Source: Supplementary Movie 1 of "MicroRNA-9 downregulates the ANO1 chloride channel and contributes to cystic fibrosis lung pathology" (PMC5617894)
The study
The authors work on anoctamin 1 (ANO1), a calcium-activated chloride channel of airway epithelial cells, and on the microRNA miR-9. They designed a target site blocker (TSB), a modified oligonucleotide that binds the predicted miR-9 site in the ANO1 3'UTR, and test it in CF cells, among other models.

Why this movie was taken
It documents the delivery method for the single-cell experiments. CF cells (the methods point to the human bronchial epithelial line CFBE41o-, on glass-bottom dishes) are injected with a microinjection tip loaded with ANO1 TSB or control TSB; the description does not say which is in the tip at any moment. Single panel, greyscale transmitted light, 63x objective, recorded at 5 frames per second. No fluorescent marker is described for this movie, and no clock or scale bar is visible in the frames supplied. The file repeats many frames, so playback time may not be real time.

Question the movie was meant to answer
How do the tip and the individual cells behave during the microinjection procedure?

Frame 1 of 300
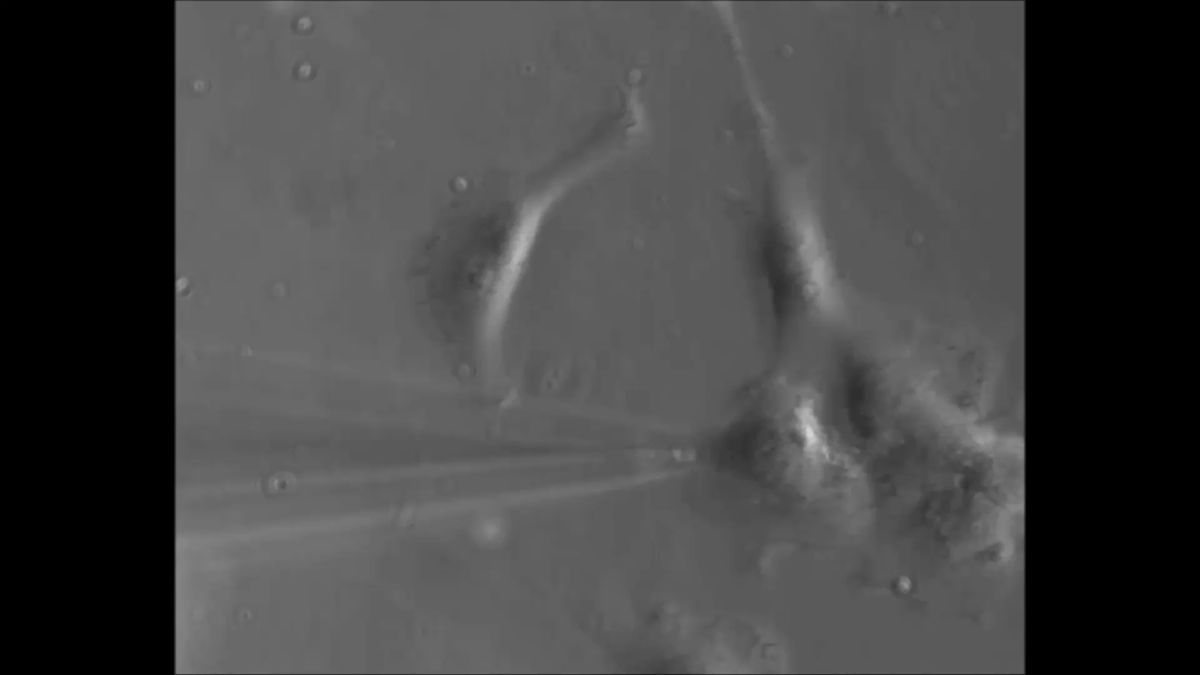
These are human bronchial epithelial cells from a CF line, sparse on glass, so they lack the continuous, polarised sheet that moves salt and water in an airway. In CF, the CFTR chloride channel fails. ANO1, a separate chloride channel opened by cytosolic calcium, could carry some of that lost current, but only if the cell makes enough of it. MicroRNAs such as miR-9 generally guide Argonaute complexes to a 3'UTR, lowering translation or mRNA stability. The TSB is designed to cover the miR-9 site on ANO1 mRNA and relieve that brake on this transcript alone. Injection puts the oligonucleotide straight into the cell, avoiding the endosomes where such molecules often get trapped, but the plasma membrane must be pierced and then reseal.

At the start, the cells are adherent and look intact: one is slender and bowed, another sends out a long, thin process, and a thicker, granular group lies beside it, its relief coming from refractive gradients. The micropipette tip sits at the near edge of this group, probably poised to inject. I see no clear dent, swelling or leakage, and a single focal plane cannot tell contact from hovering above. Any change in ANO1 protein would probably take hours and would be invisible here.

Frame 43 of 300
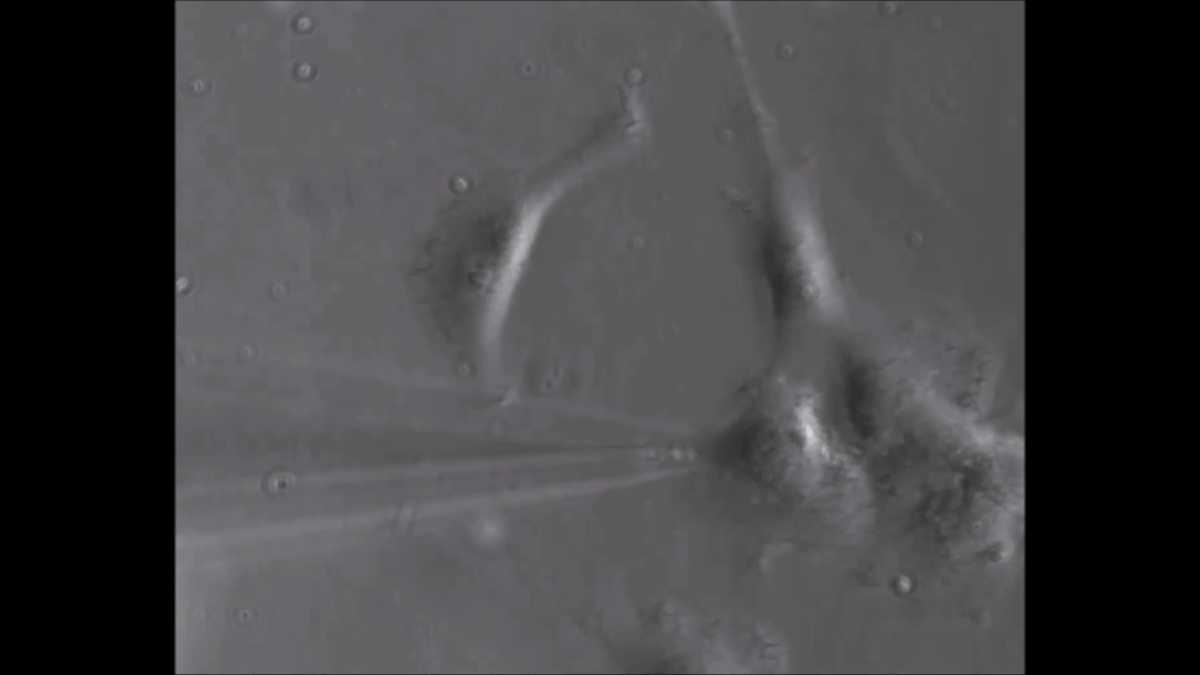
The cells keep their shape over this interval, with no sign that any membrane has been breached. The granular cell facing the pipette keeps its near edge and its refractive relief, and neither it nor its neighbours dent, swell, bleb or retract. The bowed cell and the long process also hold their outlines, so their adhesions appear undisturbed.

The bright points at the pipette tip look slightly more distinct, but the cells and the bare dish gain fine detail by a similar amount and the tip stays where it was, so this is an image-quality change and not the pipette moving toward the cell. A cell's elastic cortex would probably dimple under a pressing tip before the membrane gave way, and no dimple is visible. This is therefore most simply a baseline before injection, although a very small, gentle injection could go unseen without a tracer.

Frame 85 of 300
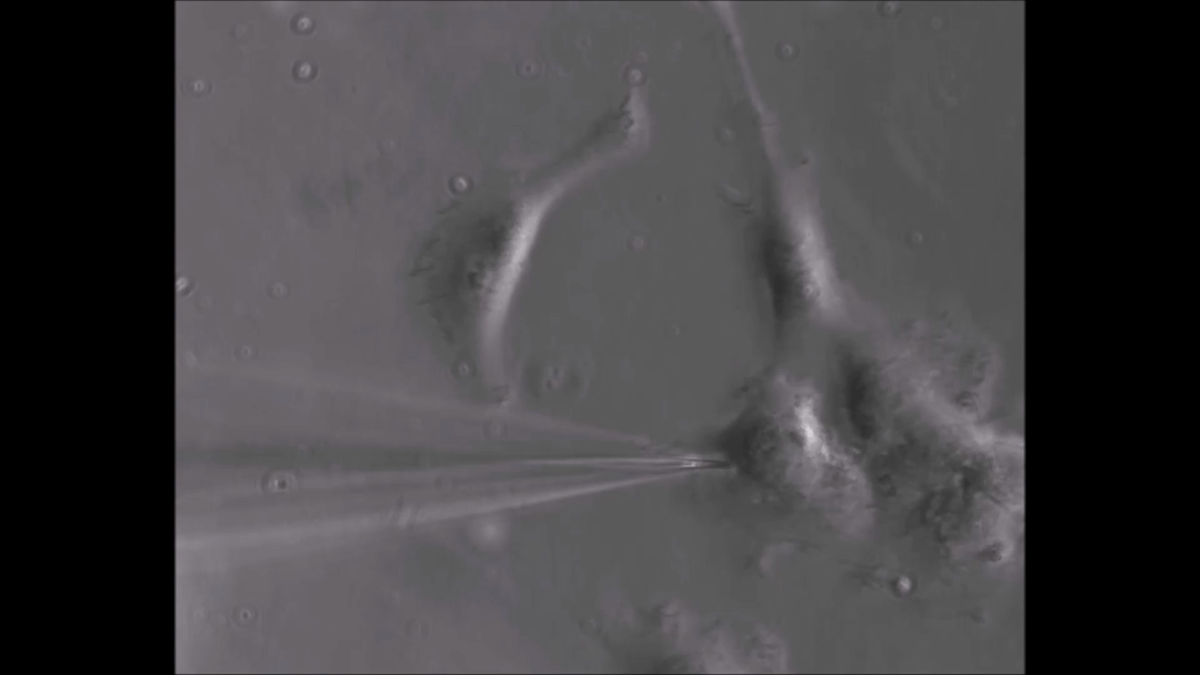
The granular cell is now being approached at its own level, but its surface shows no mechanical response yet. The pipette changes little at first, then its blurred bright points resolve quickly into a fine, sharp tip that has also moved forward to the cell's near margin. The cells' own texture stays equally sharp, so the tip itself has moved into their focal plane, most likely lowered from above, rather than the focus having been changed. That suggests the earlier tip was hovering out of plane, not yet poised to pierce this margin.

The target cell neither dimples nor slides, and its granular interior does not shift or swell. Its cortex and adhesions are therefore not visibly loaded, though light contact or slight penetration at the thin edge cannot be excluded. The neighbouring cells also hold their shape, so the approach disturbs none of them. Nothing here shows that oligonucleotide has entered the cytoplasm.

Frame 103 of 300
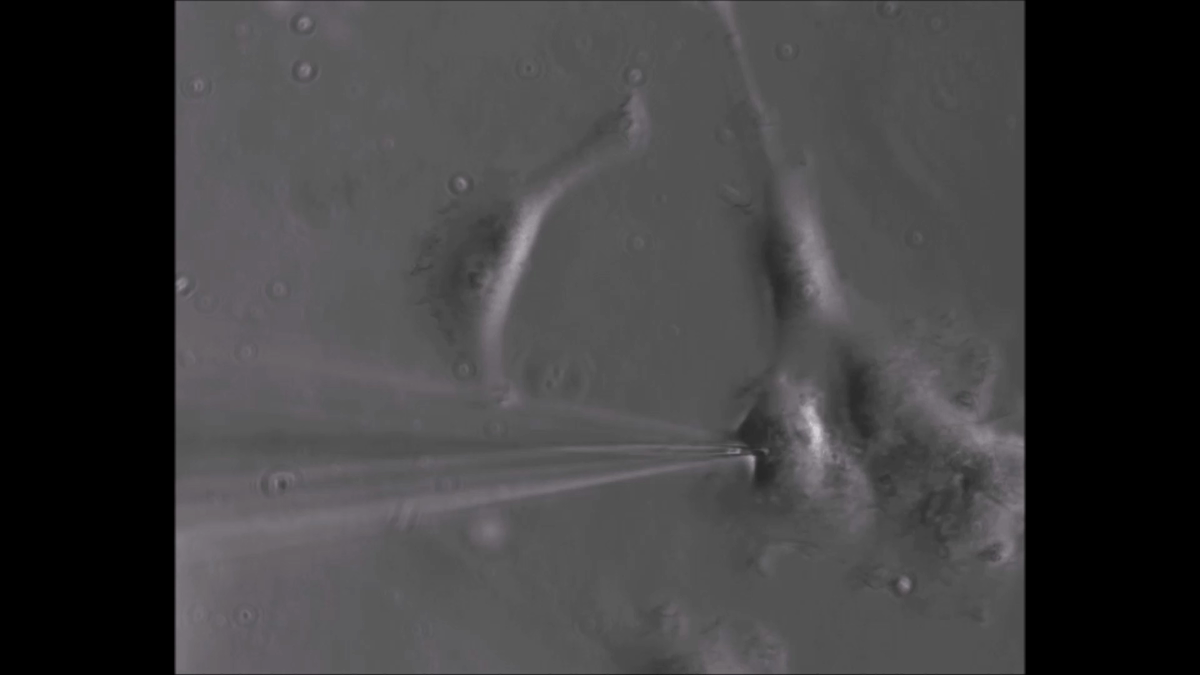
The granular cell is now under load from the pipette: its near margin yields while the rest of the cell stays anchored. The tip first only lines up along the margin, then advances, and the tapered edge is pushed back toward the cell body, becoming a steep wall with sharp refractive rims on both sides of the glass. The deformation starts only as the tip moves in and deepens with it, so passive compression of the membrane and actin cortex is likelier than active retraction. Fluid leaving the pipette could add to the push.

The bright ridge on the cell body is pushed inward only slightly, about a tenth of the tip's own advance, and the far side and neighbours hold almost still, so adhesions probably resist the force and the strain stays local. A small bright point that moves with the glass now lies ahead of the bent wall, within the cell's outline, and fits the fine end of the tip. This is the best sign of entry so far, but a tip lying over the cell, or inside a stretched, unbroken membrane, would look similar. No general swelling, bleb or leakage shows that oligonucleotide has been delivered.

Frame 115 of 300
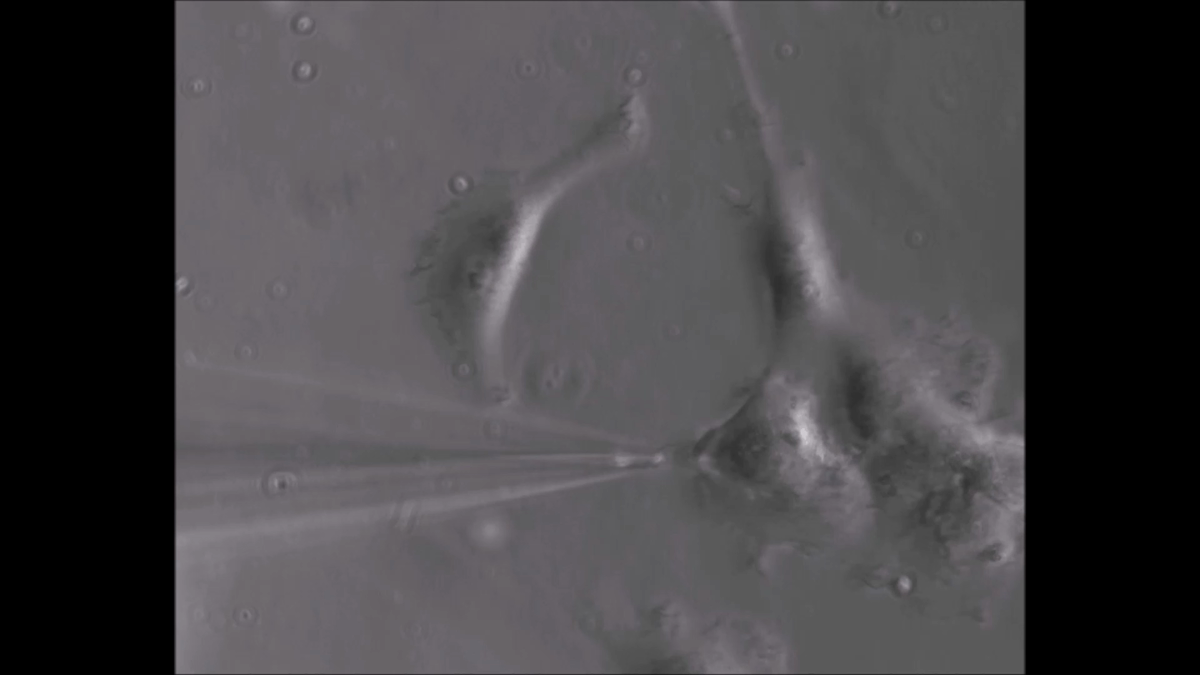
The granular cell is being unloaded: its compressed margin springs back, and then the retreating pipette draws it outward. When the glass first backs off, the dent reverses and the bright ridge on the cell body returns almost to its resting place. Recoil this closely tied to unloading fits elastic return of the cortex and membrane, supporting passive compression over active retraction. The tip then withdraws further and blurs, probably lifting, with a faint strand still arching from it to the cell. The margin is now a pointed cone with a bright inner fold, and the ridge has been carried past rest toward the glass by about as much as it had been pushed in. Membrane has therefore probably stuck to the glass and carries tension into the cell body.

The far side and the neighbours barely move, so the adhesions hold. Granular texture persists, with no collapse or obvious swelling, so any puncture was probably small. Calcium entering through a wound drives repair in other cells, but holes in laser-damaged breast carcinoma cells took about 5-7 s to close (PMC7895973), so a puncture here could well still be open. The same calcium might briefly open ANO1, but neither event is visible. A faint smudge between tip and cell could be tether, leaked material or blur, so delivery remains unproven.

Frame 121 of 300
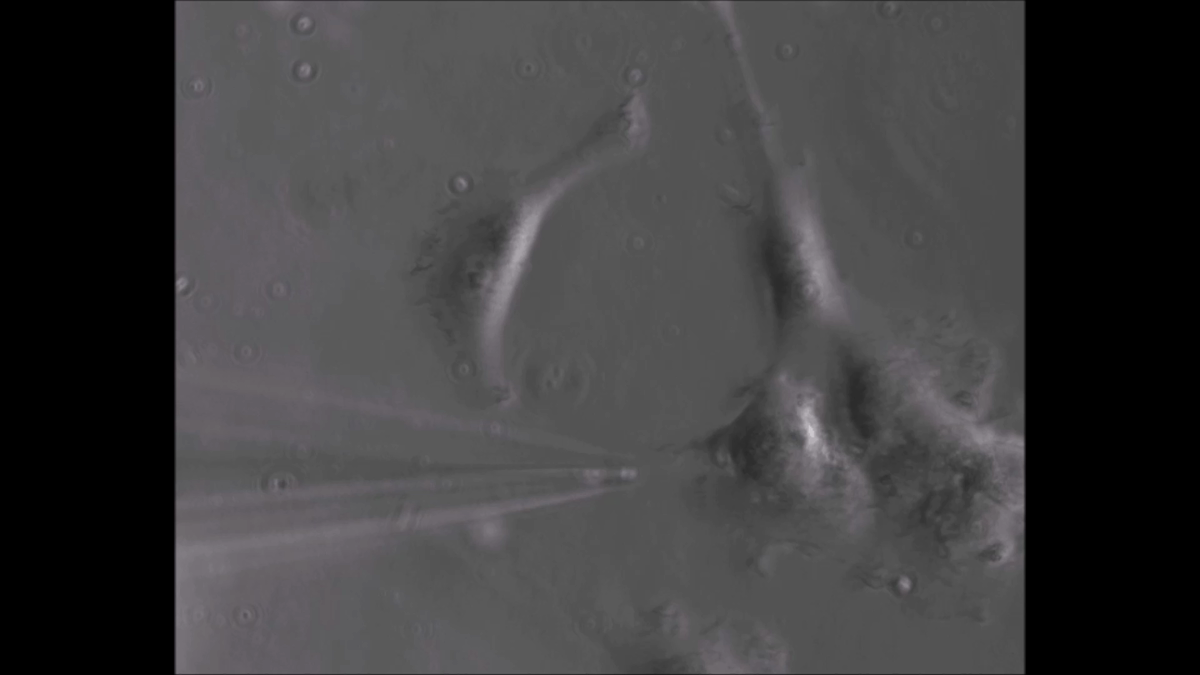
The granular cell is now free of the pipette, and its body has snapped back to rest. The glass retreats further, shifts sideways and goes slightly out of focus, while the bright ridge, drawn outward a moment ago, returns within one image to nearly its position before the push. That sudden return supports a membrane bridge having been under tension and having let go. The sharp inner fold relaxes into a softer tapered edge with a small round feature just inside it, perhaps a membrane fold, vesicle or small bleb left by the recoil. A faint wisp still points outward from this edge and runs close to the line of the earlier strand, which fits drawn-out membrane, although the pipette hid this place before and an original thin lamella cannot be excluded.

The smudge seen beside the tip has largely gone without spreading as a cloud, so substantial leakage looks less likely. The cell body keeps its granular relief and anchorage without general swelling, so the cell survives this handling for now. So soon after release, that is compatible with a puncture that is open or resealing, or with none at all. The neighbours are unchanged.

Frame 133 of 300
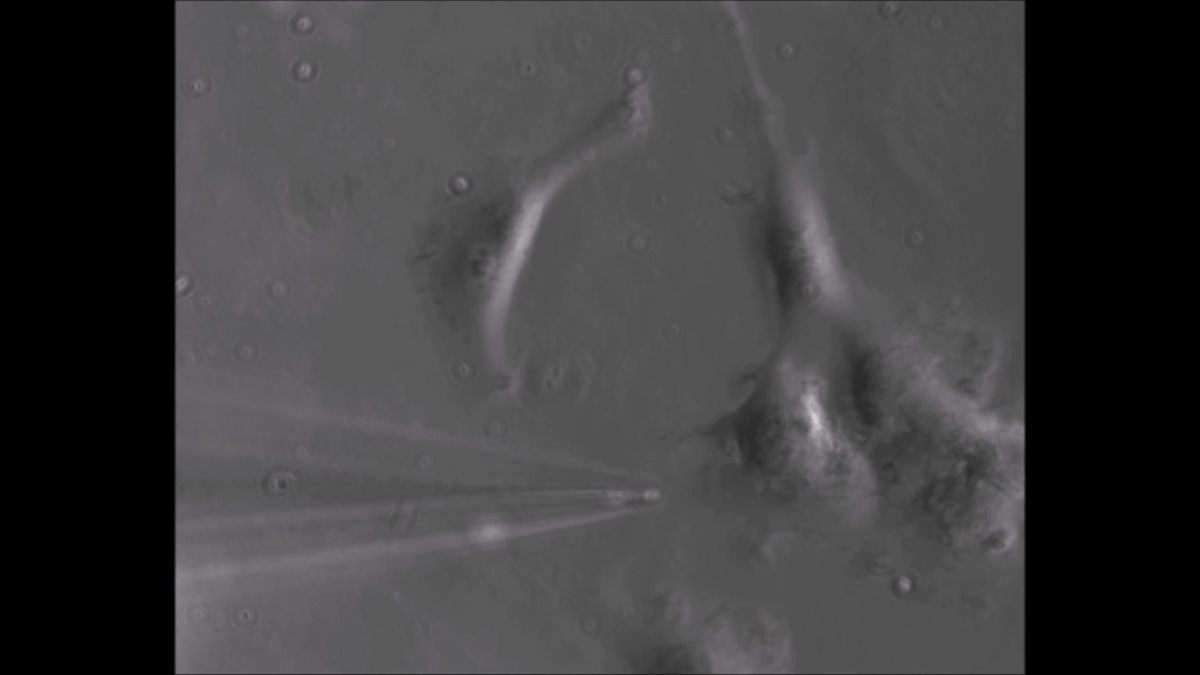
The granular cell is holding its recovered shape with the load removed, so elastic recoil appears largely over and no delayed injury response is visible. The pipette moves sideways and slightly toward the cells without touching them, then stays put while the bowed cell, the long process and the granular group all shift slightly together. Separate cells moving by a similar amount in one direction while the glass stays still points to the stage being moved, not migration or contraction, perhaps to bring another site into reach.

The target's tapered edge, the small round feature inside it and the outward wisp all travel with the cell. The wisp is therefore cell-attached, a retraction strand or thin lamella, and no longer a tether to the glass. The absence of blebs or swelling suggests that the cortex still holds the membrane and that volume control has not grossly failed. It does not show whether oligonucleotide entered, and any effect on ANO1 mRNA would be invisible here.

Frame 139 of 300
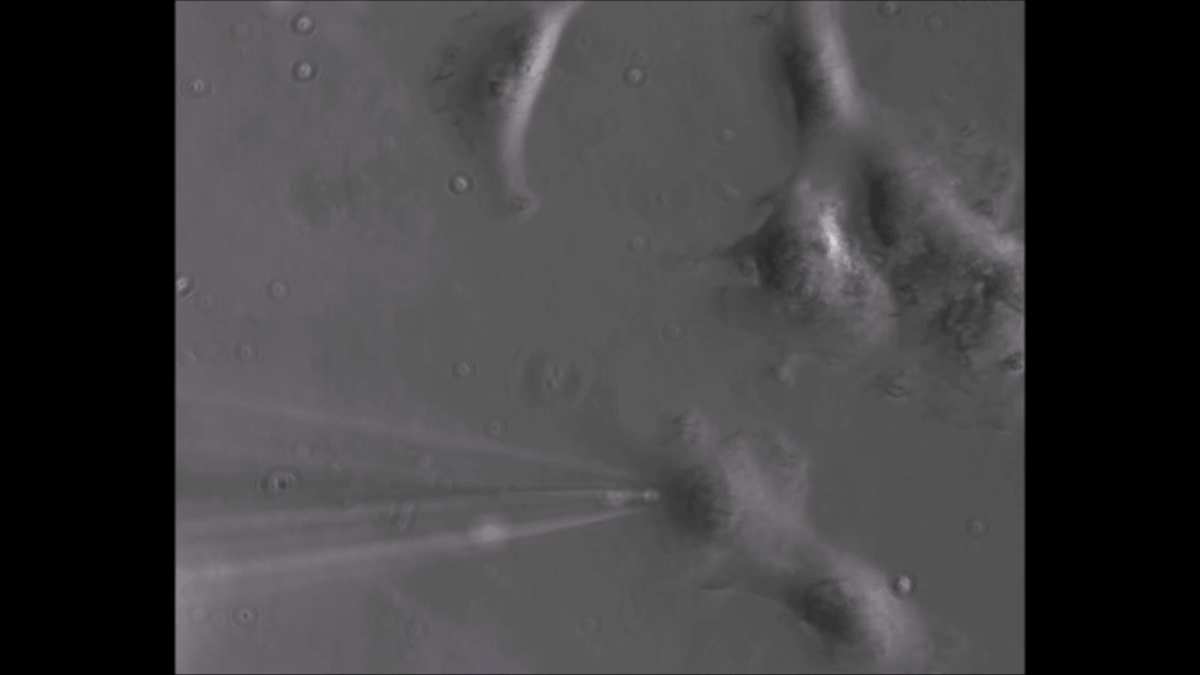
A second epithelial cell is now in reach of the pipette, while the first target leaves the site with its recovered form intact. The bowed cell, the granular group and the cell that was only partly in view all travel the same way by about the same distance as the glass stays still. This confirms a stage move rather than migration, which would also be far too slow and would not keep separate cells in step.

The first target keeps its granular relief, tapered edge, round inner feature and outward wisp through this larger move. Its adhesions therefore still hold, and no delayed bleb, swelling or collapse has appeared, although the time since release is short.

The new cell, elongated and apparently continuous with a second thick region, lies with its near margin close to the tip. It shows no dimple or recoil, so it is not visibly loaded. Its dark near side matches the relief shading of the other cells and is not evidence of injected material.

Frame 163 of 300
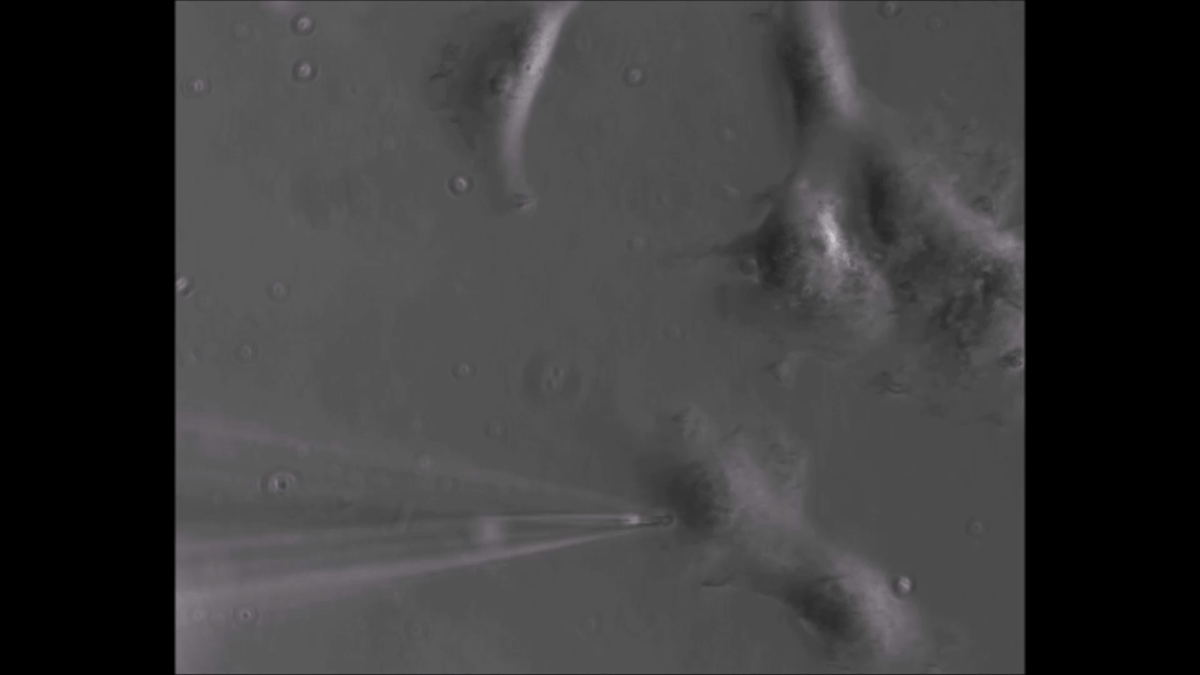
The second epithelial cell is being approached but is not yet visibly loaded. After a brief pause, the pipette slides sideways along its near margin, then its tip resolves into a fine, sharp outline and edges forward to the cell's shaded border. This repeats the lining-up that preceded pressure on the first cell. The sharpening probably means the glass is coming down to the cell's level, although some background detail fades late on, so a slight refocus may contribute.

The cell's margin does not dimple, its texture does not shift, and its link to the second thick region holds. Its cortex is therefore either untouched or under too little force to bend visibly, and there is no sign of membrane entry or oligonucleotide delivery.

With the stage now still, the first target holds its place, granular relief, outward wisp and round feature, which does not clearly enlarge, and there is no general swelling or collapse. At the stated recording rate this is only about 2 s after its release, shorter than the 5-7 s that wounds took to close in another epithelial-type line (PMC7895973). Its intact look therefore cannot tell a sealed wound from an open small one, or from none.

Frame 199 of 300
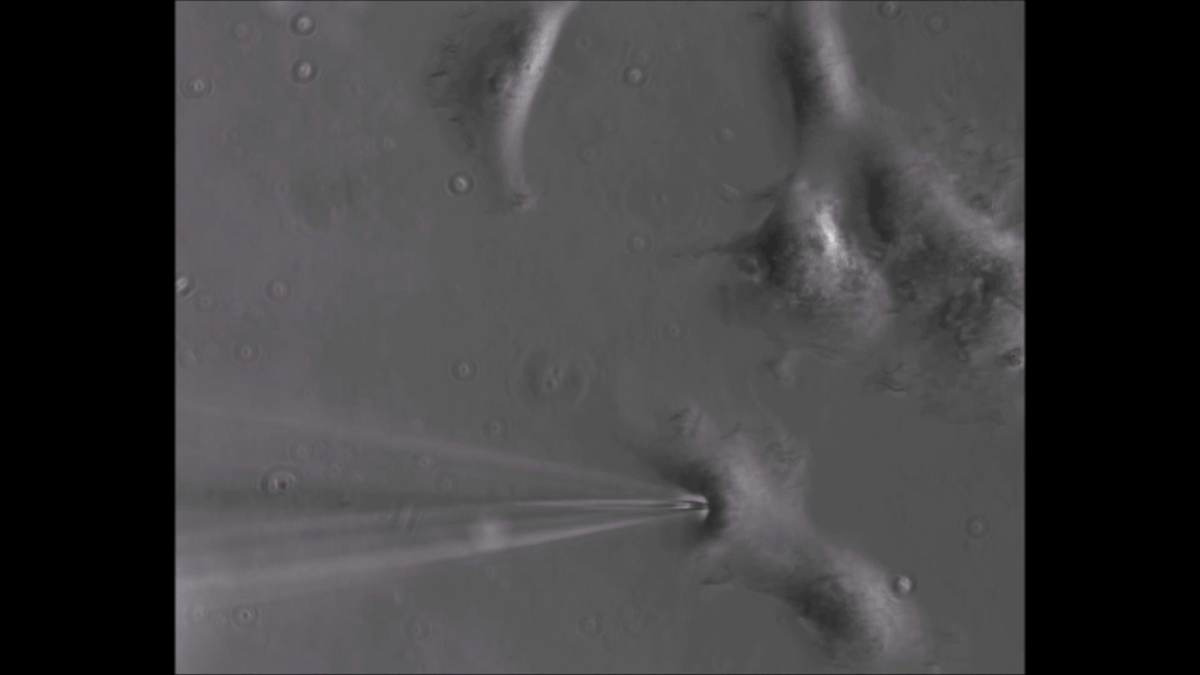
The second epithelial cell is now under load, after two pushes and not one. The tip first slides along the shaded border, then pokes in and makes a small dark dent with its end against the wall. It backs out straight away, yet the dent stays, with a bright rim, while the glass waits just short of it. Even this light touch is not fully undone within a few images, so the cortex may be relaxing slowly, or membrane may have folded or come loose there. The tip then thrusts forward and drives the border back about twice as far, into a short, steep, dark wall with sharp bright rims at the glass. The timing again fits passive compression of cortex and membrane, and a fast thrust probably helps because a viscoelastic cortex resists sudden strain and the membrane may then break.

The opposite edge and the second thick region barely move, so adhesions and cytoskeleton probably confine the strain. The tip overlaps the cell, but penetration and wrapping of intact membrane still look alike. No swelling or bleb marks fluid entry; the broad brightening behind the tip looks like uneven illumination, not leaked oligonucleotide.

The first target keeps its relief and wisp, and its round feature is at most slightly larger, without collapse.

